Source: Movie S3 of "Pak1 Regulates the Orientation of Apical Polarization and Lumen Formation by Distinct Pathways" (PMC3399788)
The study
The authors grow MDCK (Madin-Darby canine kidney) cells in three-dimensional gels, where single cells multiply into multicellular cysts or spheroids, and test how the kinase Pak1 affects their architecture. Mutant Pak1 is switched on by removing doxycycline (Tet-off).

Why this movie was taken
It belongs to a set of three comparing control cells, cells expressing constitutively active Pak1 (L107F), and cells expressing active Pak1 with two further mutations (R193G, P194A) that abolish binding to PIX, a protein that recruits Pak to cell-matrix adhesions. This one shows the PIX-binding mutant in collagen I. It is a single-panel, grey, transmitted-light (differential interference contrast) time-lapse with no fluorescent marker. The caption gives one image every 11 min (the methods say 10); the printed clock runs from 0 to 3819 min, longer than the 42–53 h stated in the figure legend. The age of the culture at the start is given inconsistently. No scale bar is visible in the frames supplied.

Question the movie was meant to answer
How do the shape, outline and movement of the cell group in the matrix change over time when active Pak1 cannot bind PIX?

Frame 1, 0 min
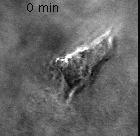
A small group of MDCK kidney epithelial cells sits in collagen I, a fibrous matrix that the cells grip through integrins. In such gels, normal MDCK cells divide and stay joined by cadherin junctions. They polarise into a smooth, round cyst, with apical membranes facing a fluid-filled lumen and basal membranes against the collagen. Shape depends on a balance between actomyosin tension, cell-cell cohesion and matrix adhesion, which Pak1, an effector of Rac and Cdc42, can shift. Here the L107F change keeps the kinase active, while R193G/P194A stops PIX from recruiting it to adhesions. The movie therefore asks what active Pak1 does to the group's outline and motility without that targeting.

At the start the group is already far from a round cyst: it is angular and elongated, with fairly straight sides drawn out to tapered corners, one ending in a slender process that reaches into the gel. Such corners suggest that the cells are anchored at a few points and pull between them, though neither adhesions nor force is visible. The granular interior shows no clear lumen, and cell borders are too indistinct to count cells. A single frame cannot say whether the corners are advancing, retracting or stable.

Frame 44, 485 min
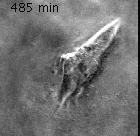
The cells turn out to be restless: their corners are not fixed anchors but are repeatedly lost and rebuilt. The slender lower process shrinks away by about 101 min, is back as two prongs by 203 min, and is lost again by about 271 min, when the whole group is shortest and lobed. Contraction winning over grip on the collagen would explain this. At 226-237 min two rounded bodies lie side by side at one corner, and from about 294 to 316 min a smooth, round body stands out at the opposite end. Cells rounding up, perhaps for division, could look like this, but no pair of daughters can be followed.

From about 316 min the cells push out again, sending several thin processes from the lower end and, within about 35 min (328 to 361 min), a long spike from the opposite end that runs to the edge of the view. That spike has since shortened into a broad, tapered tip, while the lower processes persist.

Such cycles probably reflect Rac/Cdc42-driven actin protrusion alternating with myosin contraction and adhesion release. Active Pak1 without PIX binding therefore still permits protrusion and retraction. The group stays in one piece and barely travels, so cohesion appears to hold, and no lumen is evident.

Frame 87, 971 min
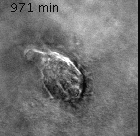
The cells lose their grip on the collagen again and collapse into a compact body, a more complete turn of the same cycle. At 565 min the group was still stretched between three corners with inward-curving sides, the shape expected of contractile tissue held at a few anchors. By 644 min all three extensions had withdrawn into blunt lobes, so release took under 80 min. The body then smoothed to an oval by about 813 min, probably because cortical actomyosin tension now outweighed adhesion.

One corner rounds into a lobe by 632 min and, from about 757 min, stands off as a smooth, sharply outlined sphere joined to the body by a narrow neck. It is clearest at 813 min and is now smaller and fainter. Blebs usually come and go far faster, so a structure lasting more than five hours is more probably a rounded cell or cell end still tethered to the group; a dying cell or a focus shift remains possible.

A small protrusion appears at the opposite pole by 892 min. A thin, straight filament runs out from the same pole between about 926 and 949 min and is lost by 971 min, a brief probe of the gel or a collagen fibre pulled taut. The flanks are now straightening, suggesting that the cells are beginning to spread again. Rounding has produced no evident lumen, so this is contraction rather than clear cyst formation.

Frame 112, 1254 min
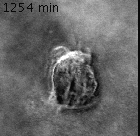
The cells complete another turn of the cycle, gripping the collagen and then letting go. Between about 1016 and 1062 min they send two processes from the same flank. The edge between them curves inward, as expected of contractile tissue slung between two anchors. Both processes last for roughly two hours, the lower one reaching far into the gel until about 1175 min, but they have shortened to stubs by 1197 min and are blunt by 1209 min. The group is now a compact barrel with a rounded lobe at one shoulder, so tension has probably beaten adhesion again.

Extension within an hour followed by repeated loss shows that active Pak1 without PIX binding leaves protrusion intact, while attachments do not last. The lost PIX link is not an obvious cause: in CHO cells on flat substrates, blocking PIX-PAK1 binding made adhesions larger and more stable (PMC6686007).

The small sphere on the opposite shoulder is still there at 1062 min. It is drawn to a point at 1107 min, is a rounded knob again at about 1140 min, and merges into the corner by about 1186 min. A rounded cell end that spreads, rounds and is drawn in fits this. Elongated lines inside may be cell borders; no lumen is evident.

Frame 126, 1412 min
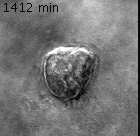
The cells finish the collapse by pulling into one smooth, compact body, and they now remodel within it instead of reaching into the gel. The shoulder lobe briefly swelled at 1276 min, then flattened and merged into a continuous outline by 1333 min. Cortical actomyosin tension and cadherin cohesion, together minimising the group's surface, would explain this, though neither is labelled.

Rounding has not brought rest. The group passes from an egg tapered at one end, to a blunt square, to a rounded triangle within about 80 min, without sending out a long process. The internal lines, probably cell borders, also change arrangement between successive views, so cells are probably sliding past one another or turning. MDCK groups can rotate in gels, but with no cell traceable, and focus possibly shifting, rotation is not shown.

Fine streaks beside the narrower end could be retraction fibres or pulled collagen. No clear lumen appears, so the smooth outline still does not indicate a cyst.

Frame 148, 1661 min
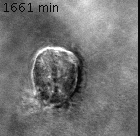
The cells stay pulled together in one compact body, but they keep reshaping it. They round up almost fully by 1457 min, taper toward one end by 1581 min, round again with a low shoulder at 1615 min, and now form a dome on a narrower, blunt base. Shape changes within tens of minutes suggest that cortical tension is being redistributed, probably as cells shift their contacts, while cohesion keeps the outline continuous.

The base may be regaining a grip. The gel beside it now looks brighter and more fibrous, as if collagen were being pulled, though a focus change could do the same. The fine streaks along the flank persist, but no long process has extended.

Internal lines run crosswise at 1615 min and lengthwise now, which fits cell rearrangement or turning without proving either. A lengthwise dark line could be a cell border; no lumen is clear. The group's sideways shift is largely shared by a speck in the gel, so it is weak evidence for migration.

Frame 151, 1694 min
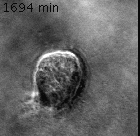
The cells keep narrowing their base while the rounded end stays broad, so the group goes from a dome on a blunt foot to a top-heavy, tapering body within about 30 min. The dome also sinks slightly toward the base, making the body a little shorter. Uneven cortical actomyosin tension, stronger around the base, could produce this shape without any cell leaving the group.

One basal corner probably still holds the collagen. A compact bright spot stays close to the same place in the gel as the flank beside it pulls inward, and short fibres fan out from it. This modestly strengthens the earlier idea of a local grip, although a retraction remnant or collagen at a different focus could look the same. No long process extends.

The lengthwise dark line inside is gone within 11 min, and oblique streaks now cross the interior. Reading that line as a stable cell border is therefore less secure: cells may be rearranging, or the focal plane may have shifted. There is still no clear lumen.

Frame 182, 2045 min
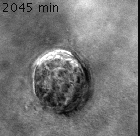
The cells let go of their last visible hold on the collagen and round up into a smooth ovoid. The bright spot at the basal corner still touches the flank at 1751 min but is gone by 1807 min. Later only small specks lie in the gel nearby, perhaps retraction debris. The narrow base then fills out, leaving a broad oval by 1875 min and a nearly round body by 1988 min. So the suspected grip was transient and did not lead to new spreading. With no long process since about 1209 min, the protrusion cycle has probably stalled, with cortical tension and cohesion dominating.

The group also looks wider and longer than before. Cell growth, division or fluid uptake could enlarge it, but so could flattening or a change of focus, and no division is visible.

Internal streaks keep rearranging, and the interior is now coarsely mottled, with a curved line enclosing a rounded area. That could be a cell border, a vacuole or an early lumen; one view cannot decide, so a cyst is still not shown.

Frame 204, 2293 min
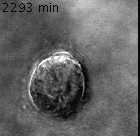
The cells start probing the collagen again, but only weakly and from one pole, so the protrusion cycle had quietened rather than stalled, as I suggested earlier. By 2169 min they raise a small pointed projection, with a thin skirt joining it to a body that stays smooth and round beneath. It has mostly withdrawn by 2214 min. By 2248 min the same side of the whole group tapers to a blunt corner, and now it is round again, with only a thin cap at that pole.

The cap's separate edge suggests a thin lamella or one flattened peripheral cell spreading over its neighbours. Rac/Cdc42-driven actin growth probably pushes it out, and cortical tension pulls it back before a lasting grip forms. An overlapping cell at another focus could look similar.

The group has not clearly enlarged further. Bright lines inside box off a central area at about 2124-2135 min, and a rounded ring stands out there at 2203 min but has blurred 11 min later. Cells packed around a centre, a rounded inner cell or a small lumen could each give such a ring; because it does not persist at this focus, a lumen is still not shown.

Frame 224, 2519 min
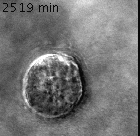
The cells stay rounded up, and their probing of the collagen remains shallow and short-lived. The thin cap flattens into the outline by 2327 min. The same pole rises into a low, blunt peak at 2440 min and subsides again by 2519 min, leaving only a doubled edge on its shoulder. Repetition at one pole suggests that cells there still drive local actin protrusion, but cortical tension and cohesion probably pull it back before it grips the matrix.

The group becomes slightly wider and more nearly circular. One flank reaches a small speck in the gel that previously lay clear of it, while the opposite flank draws in a little. This fits a slight shift plus modest spreading, with growth or a focus change also possible; it is not sustained migration.

Internal bright patches rearrange between views, compatible with cell movement or turning, though no cell can be followed. At about 2497 min they close into a small ring around a dark centre, which has broken into coarse mottling by 2519 min. Cells may be packed around a common centre, but one brief ring without a clear cavity does not show a lumen-bearing cyst.

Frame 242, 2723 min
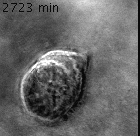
The cells at the probing pole now push into the collagen more decisively, after a first attempt that failed. The group lengthens from a near-circle into an oval by 2553 min, then becomes an egg tilted toward that pole. A faint corner rises on its shoulder from about 2644 min and has largely sunk back by 2689-2700 min. Within the next 23 min it returns as a sharp, pointed corner with a nearly straight flank. Repeated fast extension fits local Rac/Cdc42-driven actin growth that only now overcomes cortical tension, perhaps with a new hold on the collagen at the tip. A small, rough bump on the opposite flank at about 2576-2632 min comes to nothing.

The broad cap behind the corner has its own outer edge, while a second curved edge bounds the rounded mass beneath. This favours one or a few peripheral cells spreading over their neighbours, although overlap at another focal depth remains possible. The group stays in one piece.

Between about 2542 and 2565 min bright lines ring a central area about a third of the group's width, with streaks around it and one line running out to the edge. Cells arranged around a shared centre, perhaps a small lumen, would look like this; so would the borders of one inner cell. It is lost by 2587 min, so cyst formation is still not shown.

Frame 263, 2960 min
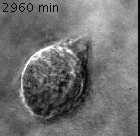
The cells at the probing pole restart the full extend-and-release cycle, while the rest of the group stays round. The corner lengthens into a tapering process, which by about 2802 min draws out into a slender spike, the first long one since about 1209 min. Its straight, thin tip suggests a brief grip on the collagen, although a fibre pulled taut could form part of it. The spike lasts about an hour: it is still visible at 2858 min and gone in the next view, 11 min later, leaving a blunt corner. At 2938 min a second thin, curved spike springs from the same pole within about 11 min, and by 2960 min it has shortened into a broad triangular process.

Probably Rac/Cdc42-driven actin growth keeps restarting here, and myosin tension breaks attachments that do not mature. Regrowth at the same pole implies lasting local polarity, or collagen there that is easier to enter.

The rounded mass keeps its own edge beneath the triangle, strengthening the view that one or a few peripheral cells do the reaching. They do not visibly tow the group. Interior streaks come and go, and no lumen is clear.

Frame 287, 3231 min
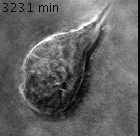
The cells turn the tip at the probing pole into a longer-lived extension, which at last becomes a long spike. The triangular process first shrinks to a short corner by 2971 min, then regrows a small pointed tip by 2983 min. It stays short until about 3096 min, lengthens by 3186 min, then within 45 min sends a long, straight spike into the gel with a shorter second tip beside it. From about 2983 min some tip is present at every view for about 250 min, so this pole probably holds the collagen better than before, perhaps through repeated regripping.

The edge separating the rounded mass from the process, still visible at 3051 min, fades as the body tapers into a teardrop with inward-curving flanks near the tip. Tension may now be reshaping much of the group rather than a few peripheral cells, but focus could equally hide the edge. Faint bands run toward the neck, perhaps elongating cells. The rear stays behind, so the group stretches rather than migrates. A small bump appears on the rear flank; no lumen is clear.

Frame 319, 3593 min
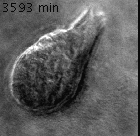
The cells lose the long spike but keep the stalk behind it, then rebuild a broader process at the same pole. The spike is still present at 3288 min and gone by 3356 min, leaving a blunt snout. Small points reappear at the tip by 3469 min, and a wide process with a ragged, blunt end now reaches into the collagen. Distal attachments therefore probably fail while actin protrusion keeps restarting here. The grip I called better is still temporary, but collapse no longer rounds up the whole group.

At 3356 min a notch and internal edge again set off the rounded mass from the cells beside it, so that boundary had probably been hidden earlier rather than lost to whole-group reshaping. A wrinkled ridge now lines the same flank, perhaps a thin overlapping cell or buckled cortex.

The rear bump is absorbed by 3356 min. The rear then moves slightly away from the tip, so there is no clear migration toward it; drift may contribute. No lumen is clear.

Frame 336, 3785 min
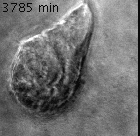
The cells blunt the process once more, then rebuild it at the same pole, so the extend-and-release cycle continues. The ragged tip retracts slightly and smooths into a rounded snout by 3717 min. A point returns by 3751 min and now reaches the limit of the view. Renewed actin growth from a retained stalk probably explains this quick recovery.

The wrinkled ridge resolves by 3627 min into two overlapping edges, which merge into one by about 3672 min. This favours a thin cell edge overlapping its neighbour over buckled cortex. The same flank then straightens between the tip and a new rear corner, as expected of tissue under tension between two holds.

A curved furrow now runs inward from a notch on this flank, separating the rounded mass from the cells that form the process. It is probably a cell-cell boundary, though focus may have revealed it. The rear barely moves, and no lumen is clear.

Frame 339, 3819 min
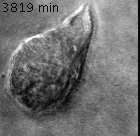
The cells let go at the rear corner but keep the process at the probing pole, so the movie ends with the group as a smooth teardrop in mid-cycle. The corner softens by 3808 min and is a rounded shoulder by 3819 min, so the second hold I suggested was brief, or was only a temporary bulge. The process narrows from a broad end to a sharp tip. Two bright edges now converge there, as if the cells forming it were being drawn taut, probably by myosin tension against a remaining grip on the collagen.

The furrow outlines the rounded mass clearly at 3796 min, fades by 3808 min and is gone now, while the flank notch smooths out. Cells may have pressed together or slid over the boundary, but focus could equally hide it, as it may have before.

Over nearly 64 h, these cells repeatedly extend and withdraw while staying together, without sustained migration or a clear lumen. Active Pak1 without PIX binding thus permits dynamic protrusion. The companion group with active Pak1 that can bind PIX also withdraws its arms, so the unstable grip need not come from losing PIX.

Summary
MDCK cells in collagen I stay joined as one group while actin protrusion, matrix grip and actomyosin contraction compete to set its shape; these forces are inferred, since nothing is labelled. The group starts angular (0 min), then extends and withdraws repeatedly: it is shortest at about 271 min, spreads again from about 316 min, collapses between 565 and 644 min, and sends out two processes by 1062 min that are blunt by 1209 min. From about 1333 to 2553 min it stays mostly compact and rounded, with only shallow, short-lived probing. A corner sharpens at 2723 min and becomes a spike by about 2802 min that is lost by 2870 min; a second, brief spike appears at 2938 min, and a longer one by 3231 min. That spike is gone by 3356 min, but a stalk remains, and the process is rebuilt into the final teardrop (3819 min). The traced outline is about 2.8 times larger at the end than at 0 min, most of the gain coming after 2519 min; growth and proliferation are likely, although no division can be followed. A central ring appears briefly (2203, 2497, 2542-2565 min), but no lasting lumen is clear.

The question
The movie answers the descriptive question clearly for this one group. With active Pak1 unable to bind PIX, the outline alternates between angular and extended (0, 565, 1062 min), compact and smooth (1412, 2293 min) and extended from one pole (2938, 3231, 3819 min). Extensions form and disappear within tens of minutes to a few hours, no cell leaves, and the group shows no sustained migration; part of its displacement is gel drift. The companion movies place this between two behaviours. The control group becomes and stays a smooth, rounded mass that enlarges without long processes; it shows no clear lumen either, so a missing lumen does not mark the mutant. The active-Pak1 group that can bind PIX throws out thick arms and sheds two pieces by about 1514 min, which stay apart for hours. Protrusion therefore does not require PIX binding, whereas shedding of cells may. A weaker grip caused by PIX loss is not supported: the PIX-binding group also withdraws its arms early on, and in CHO cells on flat substrates blocked PIX-PAK1 binding made adhesions larger and more stable (PMC6686007). With one group per condition, these contrasts are only suggestive.

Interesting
1. The late process rebuilds at one pole and points in much the same direction as a corner at 0 min and the spike at 361 min. Aligned collagen or a softened track could guide it, or the cells could retain polarity. The repetition is clear; the cause is uncertain. Reflectance imaging of collagen, with laser cutting of fibres or the process, could separate these.

2. A rounded mass often keeps its own edge beside the reaching cells (2723, 2960, 3796 min), suggesting that a few peripheral cells act as leaders. Confidence is moderate because focus can hide or reveal edges. Mosaic membrane labelling with three-dimensional imaging would test it, and an apical marker would show whether the brief central rings are early lumens.

3. The group rounds up for roughly 20 h, then resumes long protrusion as a larger body. Growing cell number, matrix remodelling or changing Pak1 expression could explain this. The sequence is clear in this group, but its generality is unknown. Nuclear and Pak1 reporters, blocked proliferation and inhibited collagen-degrading proteases, compared across many groups, would help.

